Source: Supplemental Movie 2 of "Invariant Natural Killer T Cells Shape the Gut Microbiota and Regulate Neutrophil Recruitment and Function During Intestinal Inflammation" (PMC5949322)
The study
The authors induce colitis in mice with dextran sodium sulfate (DSS) in the drinking water and ask what iNKT cells, the gut microbiota and neutrophils each do in the disease.

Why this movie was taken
It is the day 7 DSS example of colon intravital imaging; a companion movie shows baseline. An anaesthetised LysM-eGFP reporter mouse was given 2% DSS, and its exteriorised intact colon was imaged by multiphoton microscopy under atropine superfusion. No iNKT-cell depletion is mentioned for this movie. Green is LysM-eGFP; the paper identifies circulating neutrophils as round, brightly green cells. Red is PE-conjugated anti-CD31, injected intravenously to label blood vessels. Single panel, 512 × 512 pixels, one image every 1.5 s for 3 min; the printed clock reads min:sec. No scale bar is visible in the first and last frames.

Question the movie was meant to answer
At day 7 of DSS, where are neutrophils relative to the colon's vessels, and how do they behave at the vessel wall and in the tissue?

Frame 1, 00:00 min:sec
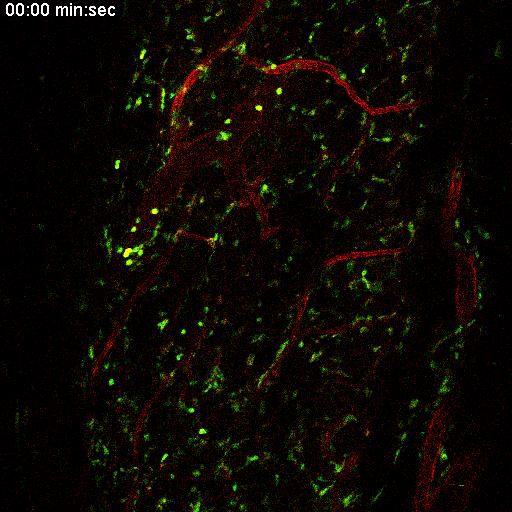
The colon wall is a vascularised tissue policed by myeloid cells. Anti-CD31 marks the endothelium, outlining narrow, bright-walled vessels and a broad, fainter one, probably a venule lying partly out of the focal plane. LysM-eGFP reports myeloid identity: the brightest round cells fit the paper's description of circulating neutrophils, while the dimmer, irregular or elongated cells may include monocytes and macrophages.

In other vascular beds, neutrophils are slowed on inflamed venular endothelium by selectins, arrest through integrins, then crawl and cross the wall. DSS injures the colonic epithelium, and exposure to luminal bacteria then drives signals that promote this recruitment. The movie asks which of these steps neutrophils are taking at day 7.

Myeloid cells are already widespread at this point, many in the spaces between labelled vessels and others strung along vessel walls. Several bright, round neutrophils lie over or beside the broad vessel, with a tight cluster near one end, suggesting local accumulation, perhaps at the endothelium. Their compact shape fits cells in blood or newly arrested, but one optical section cannot separate inside from outside the wall, especially where small capillaries label weakly. Nor can it show whether they are flowing, rolling or stuck; their displacement between frames will.

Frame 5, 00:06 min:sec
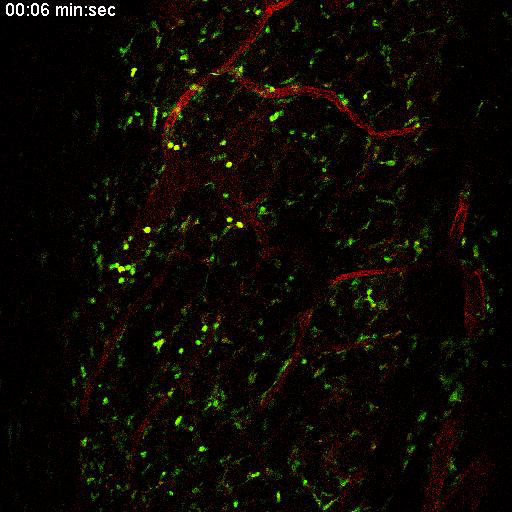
Neutrophils now separate by behaviour: some pass quickly through the broad vessel while others hold their place at its edge. Bright, round cells appear over this vessel, are gone or replaced 1.5 s later, and three different ones lie over it or its branches by 6 s. That turnover suggests a perfused venule carrying free or weakly tethered neutrophils, although sampling is too slow to link individual cells or read flow direction.

The cluster near the vessel's lower end keeps its position relative to nearby vessels, as does a round neutrophil just above it, consistent with integrin-mediated arrest. Where the narrow vessel meets the broad one, a neutrophil seems to settle by 3 s and a second lies beside it at 6 s, probably slowing or lodging there.

Irregular and elongated myeloid cells between vessels keep their places, as tissue cells would over seconds. The whole wall shifts together, so that shared displacement is not migration. No cell visibly crosses the endothelium.

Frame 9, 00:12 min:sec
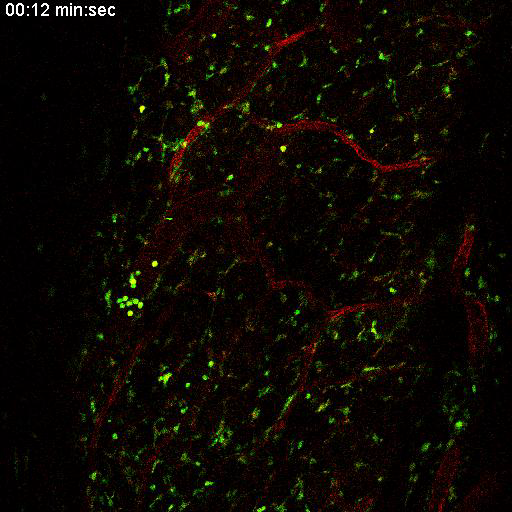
Neutrophils in the broad venule now divide more clearly into fast traffic and a held population. Short streaks, each only one or two scan lines tall, appear at different points along the lumen at 9, 10.5 and 12 s; they are probably neutrophils carried through so fast that the scan catches only a sliver of each. The pair I described as probably lodging at the narrow vessel's junction is gone by 7.5 s, so those cells were at most briefly tethered. The pair near the lower branch also disappears, by 9 s.

By contrast, the cluster and the round neutrophils just above it keep their places while this traffic passes. Firm adhesion would explain that, although tissue neutrophils overlying the vessel would also hold still. Another bright cell persists beside the venule's upper arm.

As the wall drifts, CD31 shows the venule's branches more clearly. The streaks show that this network is perfused, but not whether blood converges or divides at its junctions. No neutrophil visibly crosses the wall.

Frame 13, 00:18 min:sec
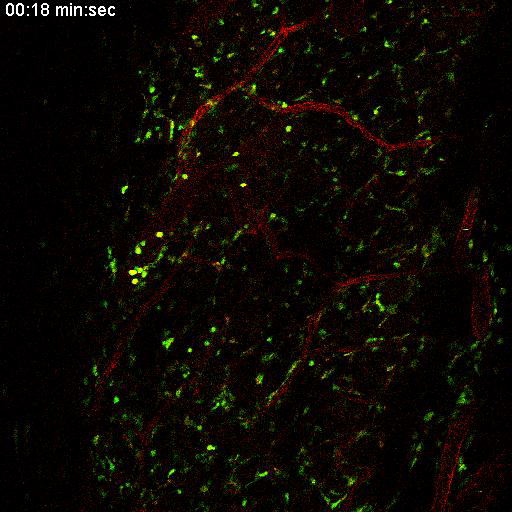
Neutrophils keep passing through the broad venule, some slowing briefly where the narrow vessel opens into it. A bright cell lies at that outlet at 15 s, and by 16–18 s bright cells also lie just inside the junction. That sequence suggests the narrow vessel feeds neutrophils into the venule, where they may decelerate through brief selectin tethers, although cells cannot be linked with certainty at 1.5 s sampling.

Farther along the lumen, two thin streaks at 13 s mark fast passage. Single compact cells seen there at 15, 16.5 and 18 s lie about a cell's width or more apart relative to fixed neighbours, and the first two look flattened. They are more likely successive passers, or one cell still moving, than an arrested neutrophil. Another streak within the right-hand vessel at 18 s shows fast traffic there too.

Round LysM-eGFP-bright cells along the narrow vessel appear at 13–16 s, while the wall is most displaced, and fade as it returns by 18 s. They are therefore probably perivascular myeloid cells entering the focal plane, not traffic. The neutrophil cluster and its neighbours above persist, which strengthens the case for firm holding. No wall crossing is visible.

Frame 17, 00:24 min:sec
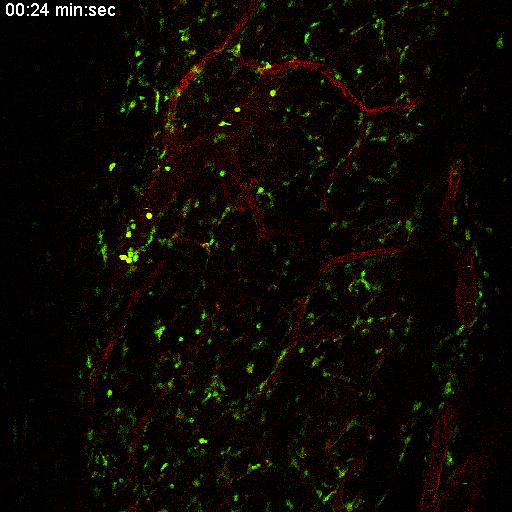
Neutrophils keep arriving through the narrow vessel that opens into the broad venule, while a held population lines the venule's margin. One bright cell sits at the narrow vessel's mouth at 19 s, and two or three crowd there in single file at 21 s, as if a small train were squeezing through together. By 22 s they are gone, and a neutrophil appears beside the held cell above the cluster, only to vanish by 24 s. That fits cells passing downstream with at most brief tethering, though individual cells cannot be matched.

By contrast, a compact neutrophil at the margin of the venule's upper arm has kept within less than a cell's width of the same spot, relative to fixed tissue cells, since the first frame. Another does so at the arm's far edge. Holding for 24 s favours arrest over free flow or rolling, if these cells are inside the vessel.

Thin streaks beside the held cell above the cluster and in the right-hand vessels show blood still moving fast. The cluster persists; its apparent tightening comes and goes with wall motion. No transmigration is visible.

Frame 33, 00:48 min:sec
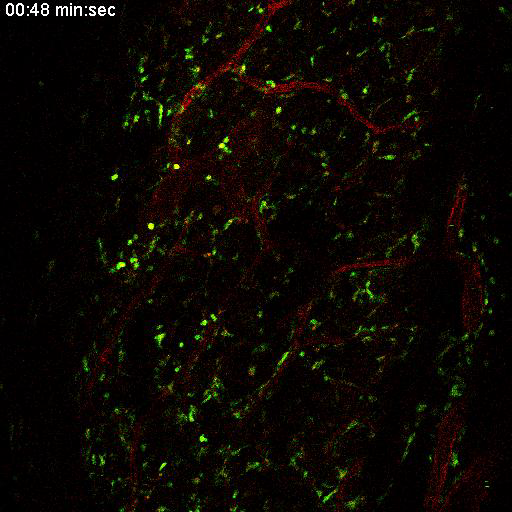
New neutrophils now join the held ones at the venule wall. Several bright cells gather beside the long-held upper-arm cell at 28–30 s, and from 31 s one stays touching it, making a pair that keeps its spacing through 48 s. That spot had no settled cell earlier, even when the wall passed through similar positions, so capture from blood is more likely than a cell coming into focus. A hold of about 17 s so far, beside a partner already there for 48 s, favours firm, probably integrin-mediated adhesion. A third cell lies beside them by 43 s. Another neutrophil appears farther down the lumen at 28 s, likewise at a previously empty spot, and largely keeps its place.

Flow continues past them. An extra cell beside the long-held neutrophil above the cluster at 28 s is gone by 31 s, and one near the new group at 40 s is gone by 43 s. Streaks mark fast cells at the left branch at 40 and 43 s.

The old cluster persists without growth, looking somewhat thinner by 40–48 s; its fuller appearance at 36 s accompanies a large wall shift. No transmigration is visible.

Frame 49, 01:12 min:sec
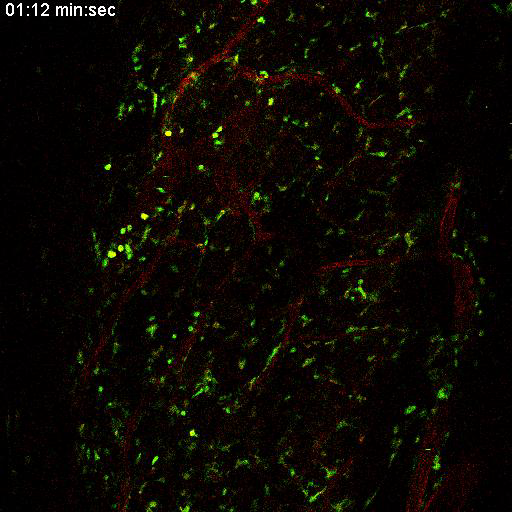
A neutrophil now holds at the mouth of the narrow vessel, where earlier cells stayed only briefly. From 52 to 72 s it keeps nearly the same distance from neighbouring stationary cells despite wall motion, favouring firm, probably integrin-mediated arrest, although identical replacements between samples cannot be excluded.

Others still pass it. Three or four trail from the mouth into the venule at 64 s and are gone by 67 s, when extra cells lie farther across the lumen; these too are absent by 72 s. A streak crosses the lumen at 60 s, so the arrested cell has not blocked flow.

The upper-arm pair and the single neutrophil below it are still in place. They dim together at 55–62 s, as do neighbouring tissue cells, then return at the same spots, so this was loss of focus and not detachment. One member of the pair has now held for about 72 s; its partner and the lower cell have held for just over 40 s.

The older cluster shows no sustained growth. Myeloid cells lining the narrow vessel reappear at 55–64 s with the wall shift and fade afterward, again as perivascular cells entering focus would. No transmigration is visible.

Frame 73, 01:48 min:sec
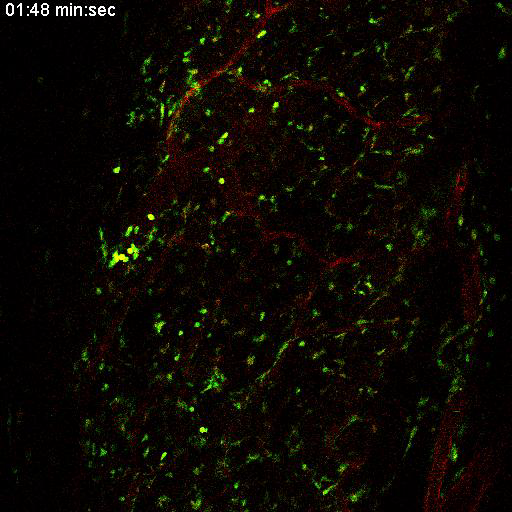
The neutrophil site at the narrow vessel's mouth has emptied: arrest here can be reversible. A cell stays there to about 79 s, the spot is lost or changed during a large wall shift at 81–86 s, and a cell is back from 87 to 91 s, with a second beside it at 87 s. By 93 s the mouth is empty while a dim tissue cell next to it remains in focus. If this was one cell it held for about 40 s; a replacement during the shift would mean shorter stays. Release into flow, probably as integrin bonds failed, fits better than wall crossing, because no cell emerges beside the vessel.

Adhesion elsewhere is building. A neutrophil takes up a new place along the upper arm from about 81 s and is still there at 108 s. Another stops farther down the venule from 96 s and keeps its spacing from the long-held single cell through 108 s. The upper-arm pair has now held for about 78 s, one member for the whole 108 s. Streaks show that flow continues.

From about 100 s the old cluster is fuller than before, even when neighbouring tissue cells are equally well focused, so neutrophils are probably being added. No transmigration is visible.

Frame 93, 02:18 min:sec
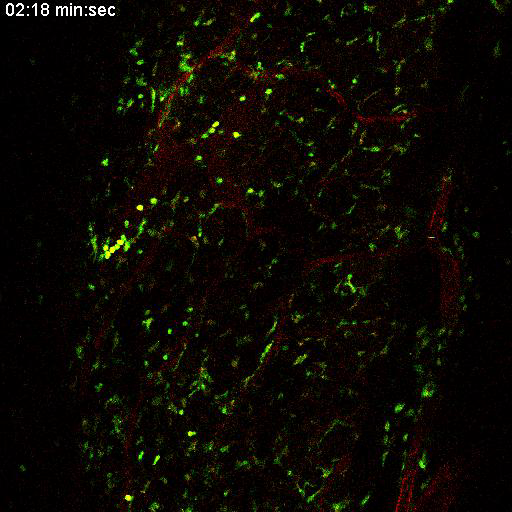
Neutrophils now accumulate on the venule wall faster than they leave. Three settle at previously empty places within a few seconds: one beside the upper-arm pair from about 127 s, one in the lower branch from 130 s, and one upstream of the long-held cell above the cluster from about 132 s. All are still there at 138 s. They arrive around a wall shift, but keep their places as it reverses, so capture is likelier than a change of focus.

Release continues too. The cell that stopped beside the single neutrophil is gone by 110 s, after about 12 s. A round neutrophil just above the cluster, in place since the opening frames, dims by 132 s and is missing at 138 s although focus has returned; it probably detached or crawled away after about two minutes. The upper-arm pair still holds, for about 107 s as a pair. The single cell below dims during the shift at 118–125 s, then returns.

The cluster is fuller at 117–126 s, dims with depth at 133 s, and at 138 s resolves into a row of round neutrophils, as expected if they line a wall or pack a small branch. CD31 traces a branch from the venule's lower limb toward the right-hand vessel, where a streak shows continuing flow. No transmigration is visible.

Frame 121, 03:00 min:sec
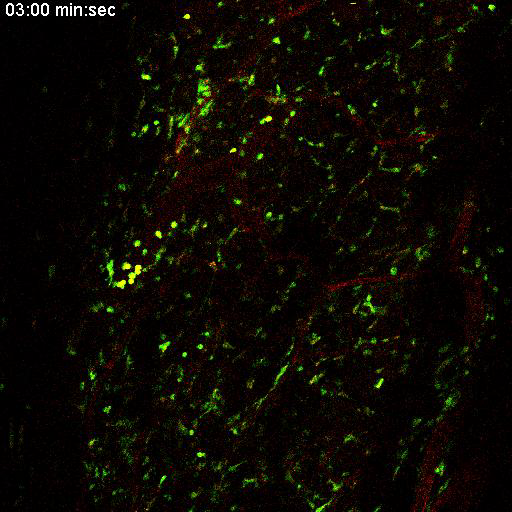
Neutrophils end the movie more numerous at the venule margin, beside continuing flow. Two round cells above the old cluster keep their spacing to 180 s: one has been there from the start, the other since about 132 s. The cluster dims to a blur at 159 s during a depth shift and then returns, so its loss was not detachment. Its earlier row now looks like a looser, broader group, through rearrangement or a new focal depth, and remains fuller than in the first minute.

Capture continues. One upper-arm site held a single cell at 138 s but shows a touching doublet at 162 s and again from 171 to 180 s. Another neutrophil stands between the cluster and the two cells above it at 162 s and stays from 168 s, near the spot vacated earlier.

Release continues as well. The partner in the original upper-arm pair is no longer distinct from about 154 s, and the single cell farther down the lumen is missing by 177 s although tissue nearby is in focus. An extra cell lower in the lumen at 168 s is gone by 171 s, and streaks at 162, 174 and 177 s mark fast flow.

Over three minutes, this movie supports passage, reversible stopping and durable, probably integrin-mediated adhesion with net accumulation, but shows no transmigration.

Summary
The inflamed colon wall pairs flowing blood with sticky endothelium, so neutrophils are sorted by how long they adhere, and here more stay than leave. Around a CD31-labelled broad vessel, probably a venule, LysM-eGFP-bright round cells showed three behaviours. Some were carried fast, leaving one- or two-line streaks from 9 s to 177 s. Others paused for seconds, as when several trailed from a narrow vessel's mouth at 64 s and were gone by 67 s. Others held: one at the upper arm throughout, joined by a partner from about 31 s to 150 s; one above the cluster throughout; and one at the mouth from about 52 to 91 s, with a gap at 81–86 s when focus shifted. New cells settled along the venule at about 28–31 s, 81 s and 127–132 s and stayed for 40 s or more, while a few long-held cells left. The cluster at the venule's lower end thinned slightly, then filled from about 100 s; its bright area roughly doubled between the first and third minutes when neighbouring tissue cells were equally bright. Selectins and integrins probably mediate these steps, as in other venules (PMC6699825), though neither was labelled. Irregular myeloid cells between vessels stayed put.

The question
The movie answers partly. Round, bright neutrophils lie within or against the broad venule and its feeder. At the wall they pass, stop briefly or adhere durably: streaks at 12 and 43 s show passage, the mouth site (52–93 s) reversible arrest, and the upper-arm cells (0–180 s) lasting adhesion. Rolling is plausible but cannot be followed at 1.5 s sampling. The lower cluster is held and grows, but could be luminal or perivascular. In the tissue, many LysM-eGFP cells, round ones included, are nearly stationary over three minutes; in another DSS study, lamina propria neutrophils were also largely immotile, and dim irregular cells were macrophages (PMC9802210). No transmigration is visible, though one moving optical section could miss it. The companion baseline movie shows about half as many bright LysM-eGFP cells per frame, a larger vessel with frequent streaks, and a few cells that linger in a side branch. Adhesion is therefore not absent at baseline, and one movie of each, at different sites, suggests but cannot establish a DSS effect.

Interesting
1. Neutrophils concentrate, and accumulate, at one end of the venule while nearby wall stays sparse. Local adhesion molecules, low shear or adjacent damaged mucosa could create such a hotspot. Persistence is fairly certain and growth likely; position inside the vessel is not known. Z-stacks with labelled plasma and in vivo ICAM-1 or E-selectin staining would test this.

2. Three neutrophils settle at separate places within about 5 s (127–132 s), and others crowd at the narrow vessel's mouth (21, 64 s). Arrivals may come in bursts, or wall motion may briefly slow flow and favour capture. Confidence in the arrivals is moderate and in any link to wall motion low. Faster line scans with flow measurement, then selectin- or integrin-blocking antibodies, would separate these.

3. The wall still shifts under atropine, with a dominant period of about 23 s. Residual, non-muscarinic contractions could move the wall and perhaps alter flow, but aliased breathing or drift is equally possible; confidence is low. Faster imaging with a respiration trace, then a smooth-muscle relaxant, would tell.

